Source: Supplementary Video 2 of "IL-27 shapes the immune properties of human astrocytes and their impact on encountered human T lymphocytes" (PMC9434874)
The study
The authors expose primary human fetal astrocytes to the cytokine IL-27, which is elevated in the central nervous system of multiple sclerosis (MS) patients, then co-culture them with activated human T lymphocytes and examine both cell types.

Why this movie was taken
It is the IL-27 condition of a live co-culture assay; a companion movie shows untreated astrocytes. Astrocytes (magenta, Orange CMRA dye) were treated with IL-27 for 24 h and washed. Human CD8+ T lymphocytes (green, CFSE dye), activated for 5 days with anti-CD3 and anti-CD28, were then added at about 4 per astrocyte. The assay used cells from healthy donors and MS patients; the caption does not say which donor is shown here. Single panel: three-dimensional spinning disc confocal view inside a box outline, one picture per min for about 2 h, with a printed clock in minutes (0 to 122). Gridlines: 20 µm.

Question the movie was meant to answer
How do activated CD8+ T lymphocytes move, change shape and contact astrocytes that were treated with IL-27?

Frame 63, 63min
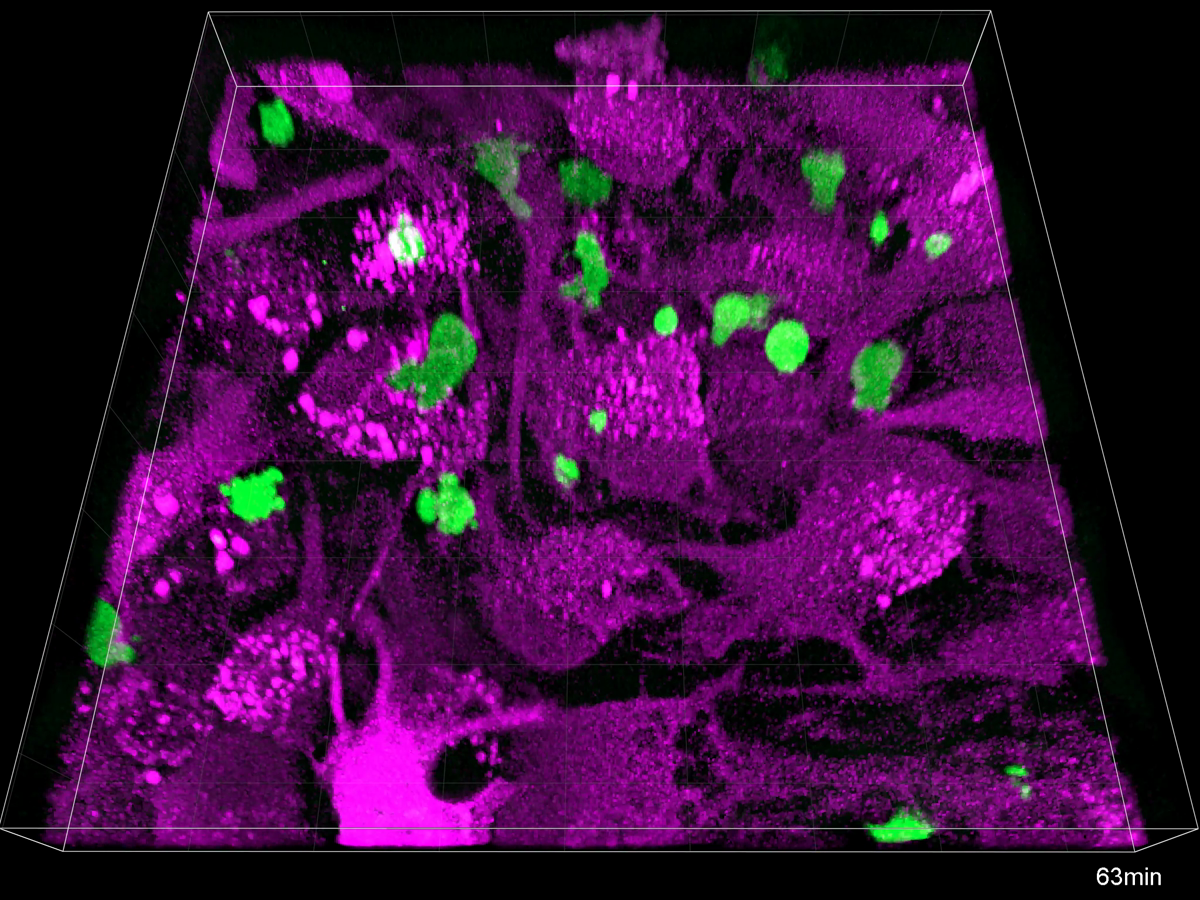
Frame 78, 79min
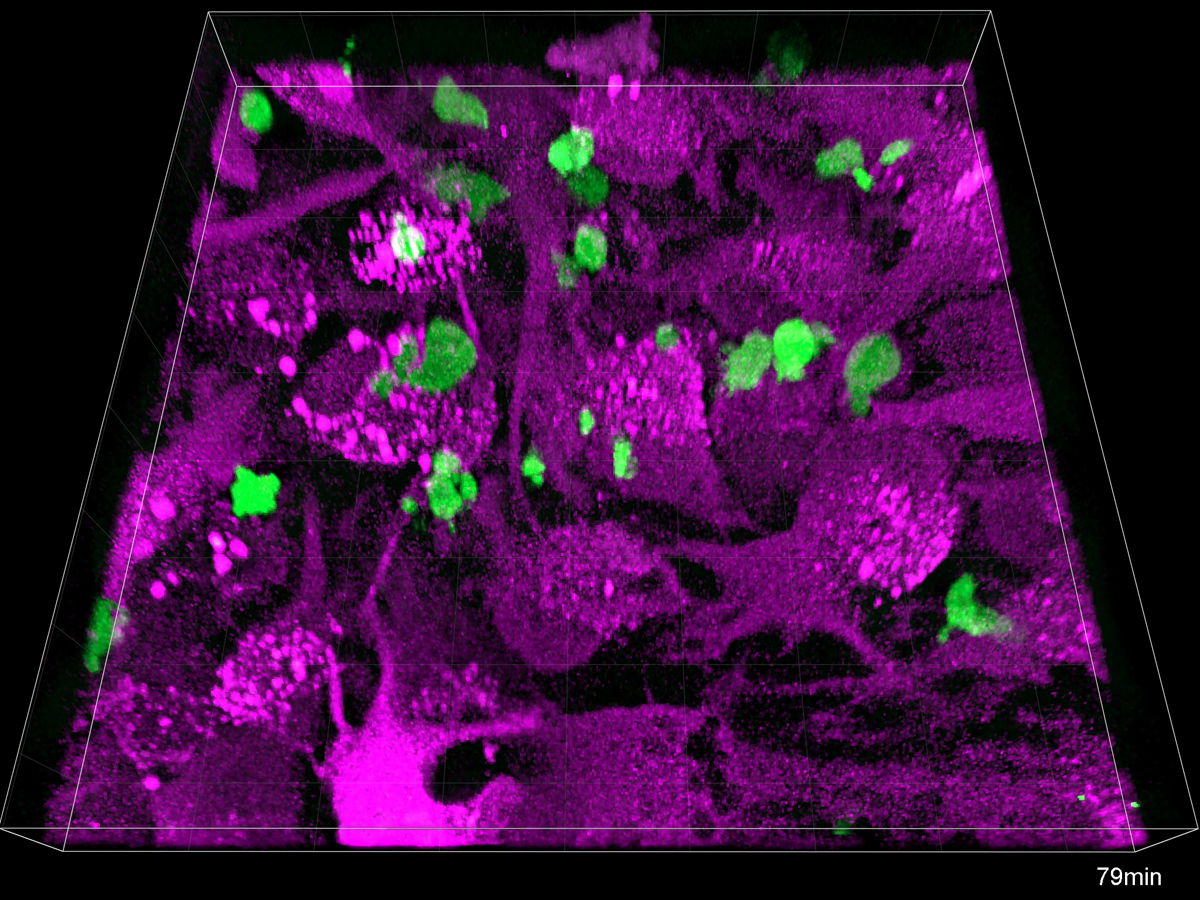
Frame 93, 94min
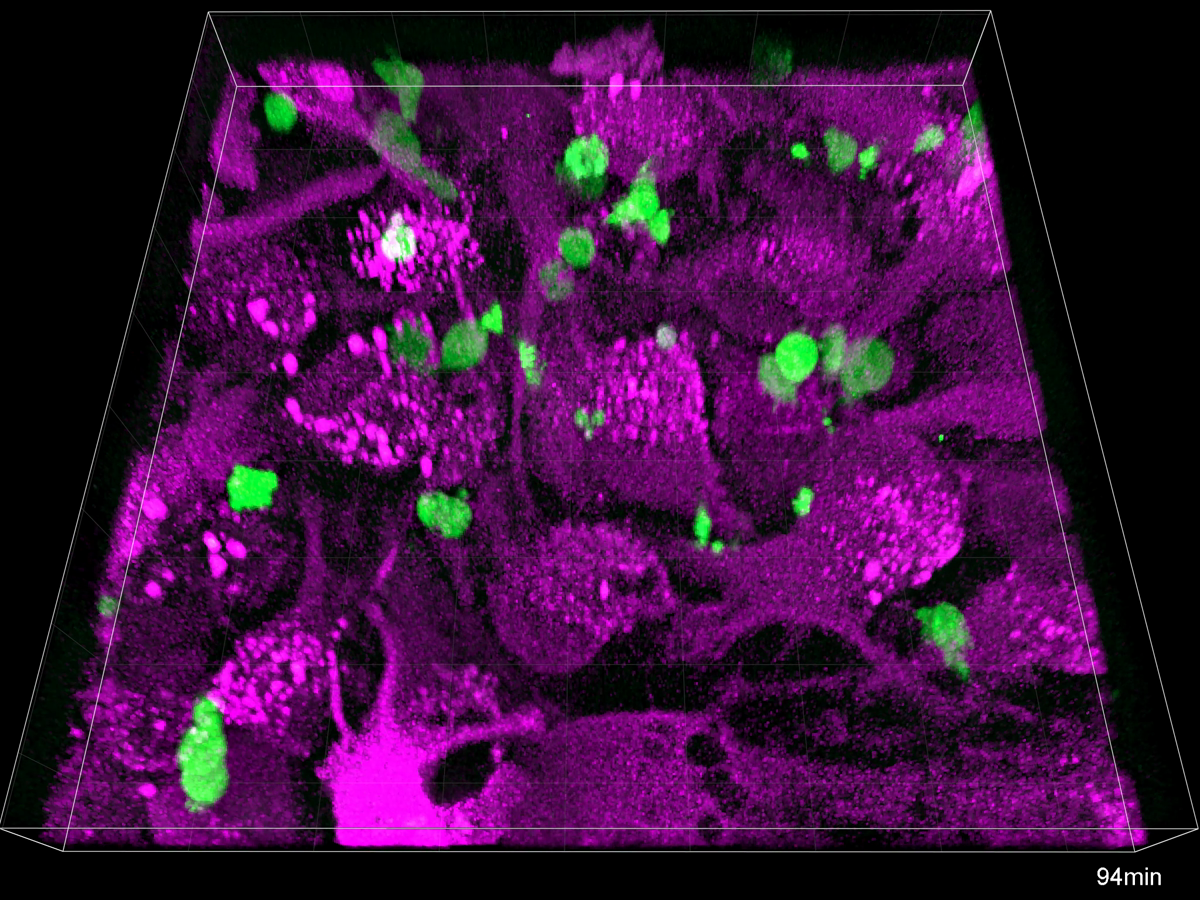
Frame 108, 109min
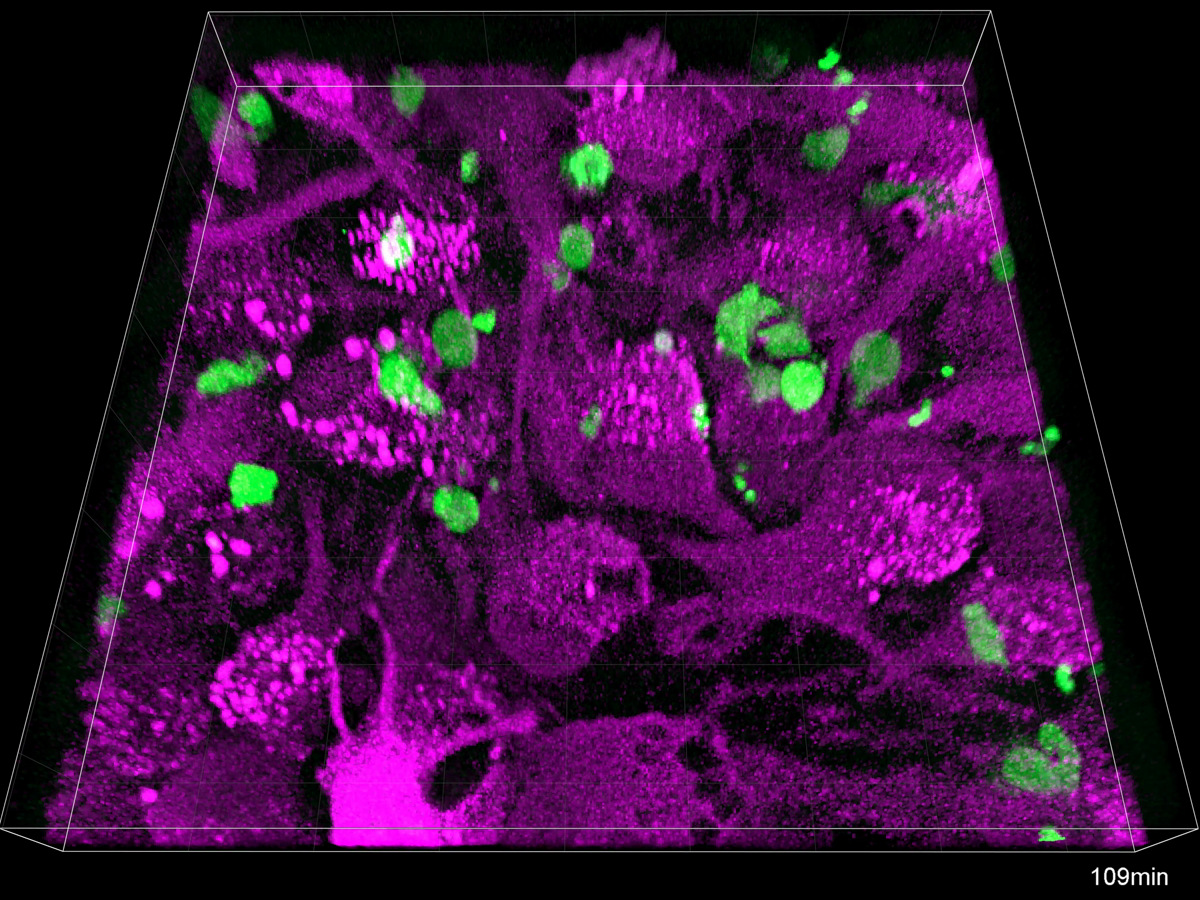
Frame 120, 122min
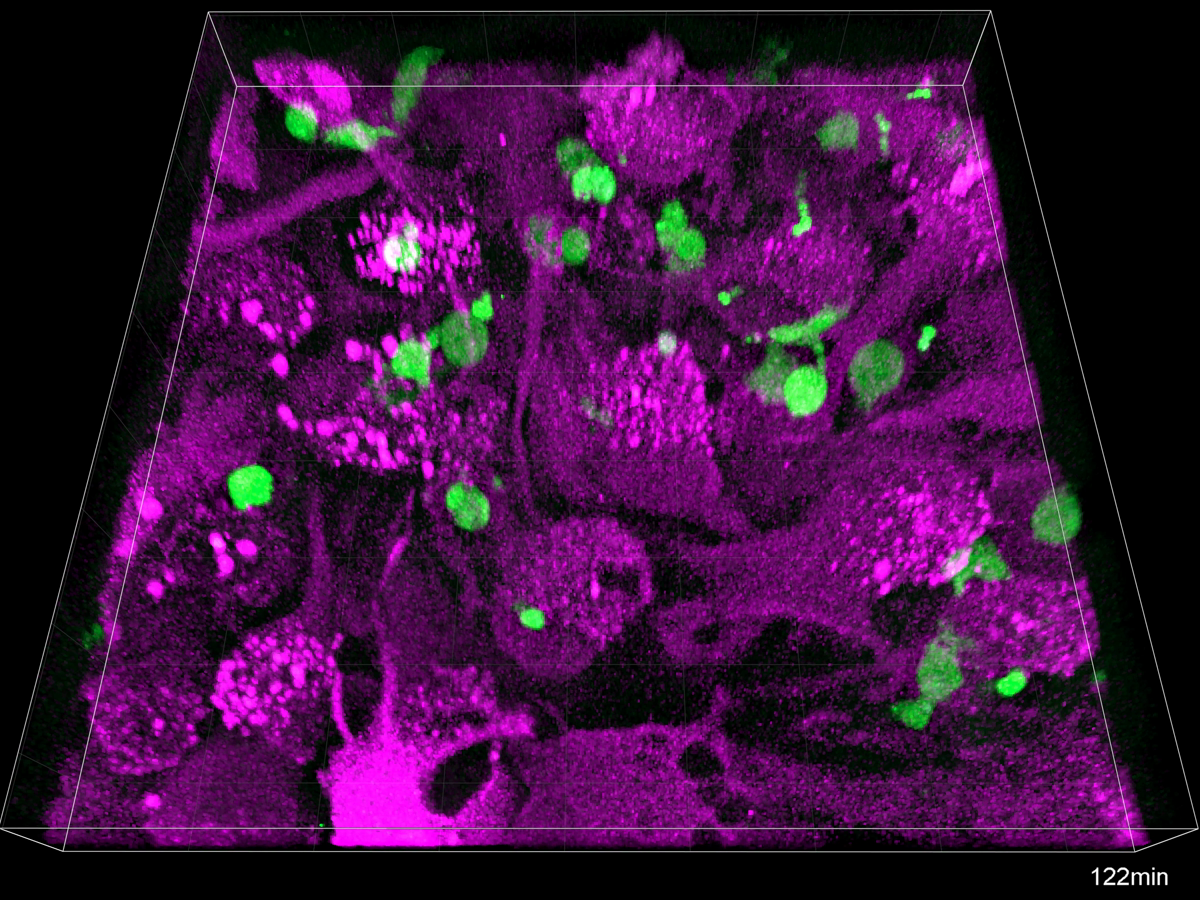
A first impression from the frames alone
Two small CFSE-positive bodies follow one route in succession, but stop at different partners. Seen: one small body leaves the near side of the central astrocyte (frames 62-79), moves rearward along the process, reaches the flank of the large round lymphocyte on the second granule-rich astrocyte by about frame 89-92, and remains there to frame 120. A second body enters the same route around frame 82, passes this point, is beside the small dim cell by frame 99, moves farther rearward by 103-106 and then lingers. Both are much smaller than nearby lymphocytes. Inference: directed travel followed by selective stopping fits small living cells or self-propelled cytoplasmic fragments using a shared track, perhaps along the process or a trail left by the first. Drifting debris is unlikely to make the turns and halts, but astrocyte surface transport is an alternative.

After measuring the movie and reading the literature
Small green bodies probably drift with the medium
Two small dye-labelled bodies do cross the same gap between astrocytes one after the other, but 28 of 35 other small moving tracks head the same way, so they are more likely passively carried T-cell debris, one piece of which stopped at a cell, than small cells sharing a track.

First, what could not be tested: no nuclear dye, beads or actin inhibition exist here, so what the bodies are, and what moves them, is inferred.

Activated CD8 T lymphocytes crawl over astrocytes. Among them are smaller green bodies, and the first reader saw two take one path in succession and stop at different cells, suggesting small cells or self-propelled fragments on a shared track.

Both are real. Body 1 jitters near the central astrocyte (frames 62-79), moves 24 µm rearward (79-88), then stays beside a round lymphocyte, its median step falling from about 4 to 0.9 µm/min. Body 2 enters from the front at about frame 70, lies 1-6 µm from body 1's path at frames 81-93, then leaves on the other side of the process and continues to the rear. The shared stretch is only 25-30 µm, and one of the two bodies makes a lasting stop.

Propulsion is not needed for body 1. With both excluded, 28 of 35 other small mobile tracks also go rearward, at about 1.3 µm/min, while parked bodies stay put. In the companion movie 26 of 31 small tracks go right, against 27 of 55 large ones. A dish-specific flow fits. One crawling T cell shows persistent steps (0.50), the two bodies none (-0.02 each). Drift plus random walk reproduces body 1's run in 57-80% of simulations and body 2's course to frame 101 in 19%.

Several results do not help or go against this. In this movie large cells drift statistically as much as small bodies; the companion drift weakens to 12 of 18 tracks with tight linking; companion small bodies are superdiffusive with loose linking (1.35); and step size is similar for small bodies and large cells. Body 2's later run exceeds the simulation (p 0.006-0.03), though linked by hand. I therefore put passive debris at about 75%, with self-propelled fragments the main rival.

The nearest paper opened, from the same laboratory and assay, reports that small debris was captured by the tracker and excluded. What remains new is only the common drift. The source paper's passages, Figs 3 and 5 and both supplementary figures do not discuss these bodies.

One separate point: Fig. 5A prints this field as 'Untr' and the companion's as 'IL-27', the reverse of the video captions. One is mislabelled, so the treatment here is uncertain.

Deciding tests: inert 3-4 µm beads in the same dish, a nuclear dye, T-cell actin inhibition.

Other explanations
Self-propelled anucleate T-cell fragments, about 14%. For: body 2's long run; shape changes (which may be z-sweep smear); points (a)-(g), which leave active motion open. Against: shared direction of 28 of 35 other tracks, no persistence in either body. Lack of a nucleus is inferred from size only.

Small living lymphocytes on a shared track or trail, about 5%. For: the stop beside a lymphocyte. Against: 3-4 µm minor axis; paths coincide for only 25-30 µm and end on opposite sides of the process.

Astrocyte surface transport, about 4%. For: part of the path follows the process. Against: rearward drift in both halves of the field, different direction in the other dish. Surface motion was not measured.

Rendering, stage drift or repeated frames, about 1%. Against: stable magenta and parked bodies.

Specific attraction to the lymphocyte: not testable from one stop.

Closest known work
Nearest, opened: PMC8100528 (passages), same laboratory and assay. It says smaller debris and dead cells were captured by tracking, debris and fragmenting T cells were excluded, dying cells were 3-6% of captured tracks, and 30-50% of default tracks were excluded or corrected. Left as new: only a measured common drift of small bodies in these two movies, a caution for tracking and not a biological finding.

PMC11906356 (opened, passages): blebbisomes, anucleate, motile, average 10 µm. Differs: here 3-5 µm, active motion not shown.

PMC13419584 (opened, passages): motile anuclear neutrophil cytoplasts, with nuclear dye, in vivo. Differs: cell type and evidence.

PMC10513376 (opened, keywords): follow-up classification paper; no passage on debris or drift found.

Not opened, search abstracts only: PMC4490561 (beaded apoptotic bodies of monocytes), PMC4552846 (anucleate leukocyte fragments bleb).

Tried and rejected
Automatic tracking lost body 1 beside the lymphocyte, and body 2 was first seeded on a parked body (B2f discarded); both redone. A motile-cytoplast reading was dropped when small bodies were found to move mostly in one direction. Both bodies were excluded from the drift estimate to avoid circularity. Withdrawn from my first version: that step size and ensemble lack of persistence favour passive motion, because large cells give similar values; and that 'almost all' small bodies drift together, replaced by counts. Link limits of 8 and 12 µm change the results and both are reported. Track counts are track pieces, not independent bodies. Automatic links truncate fast crawling cells, so the large-cell group is an imperfect control.

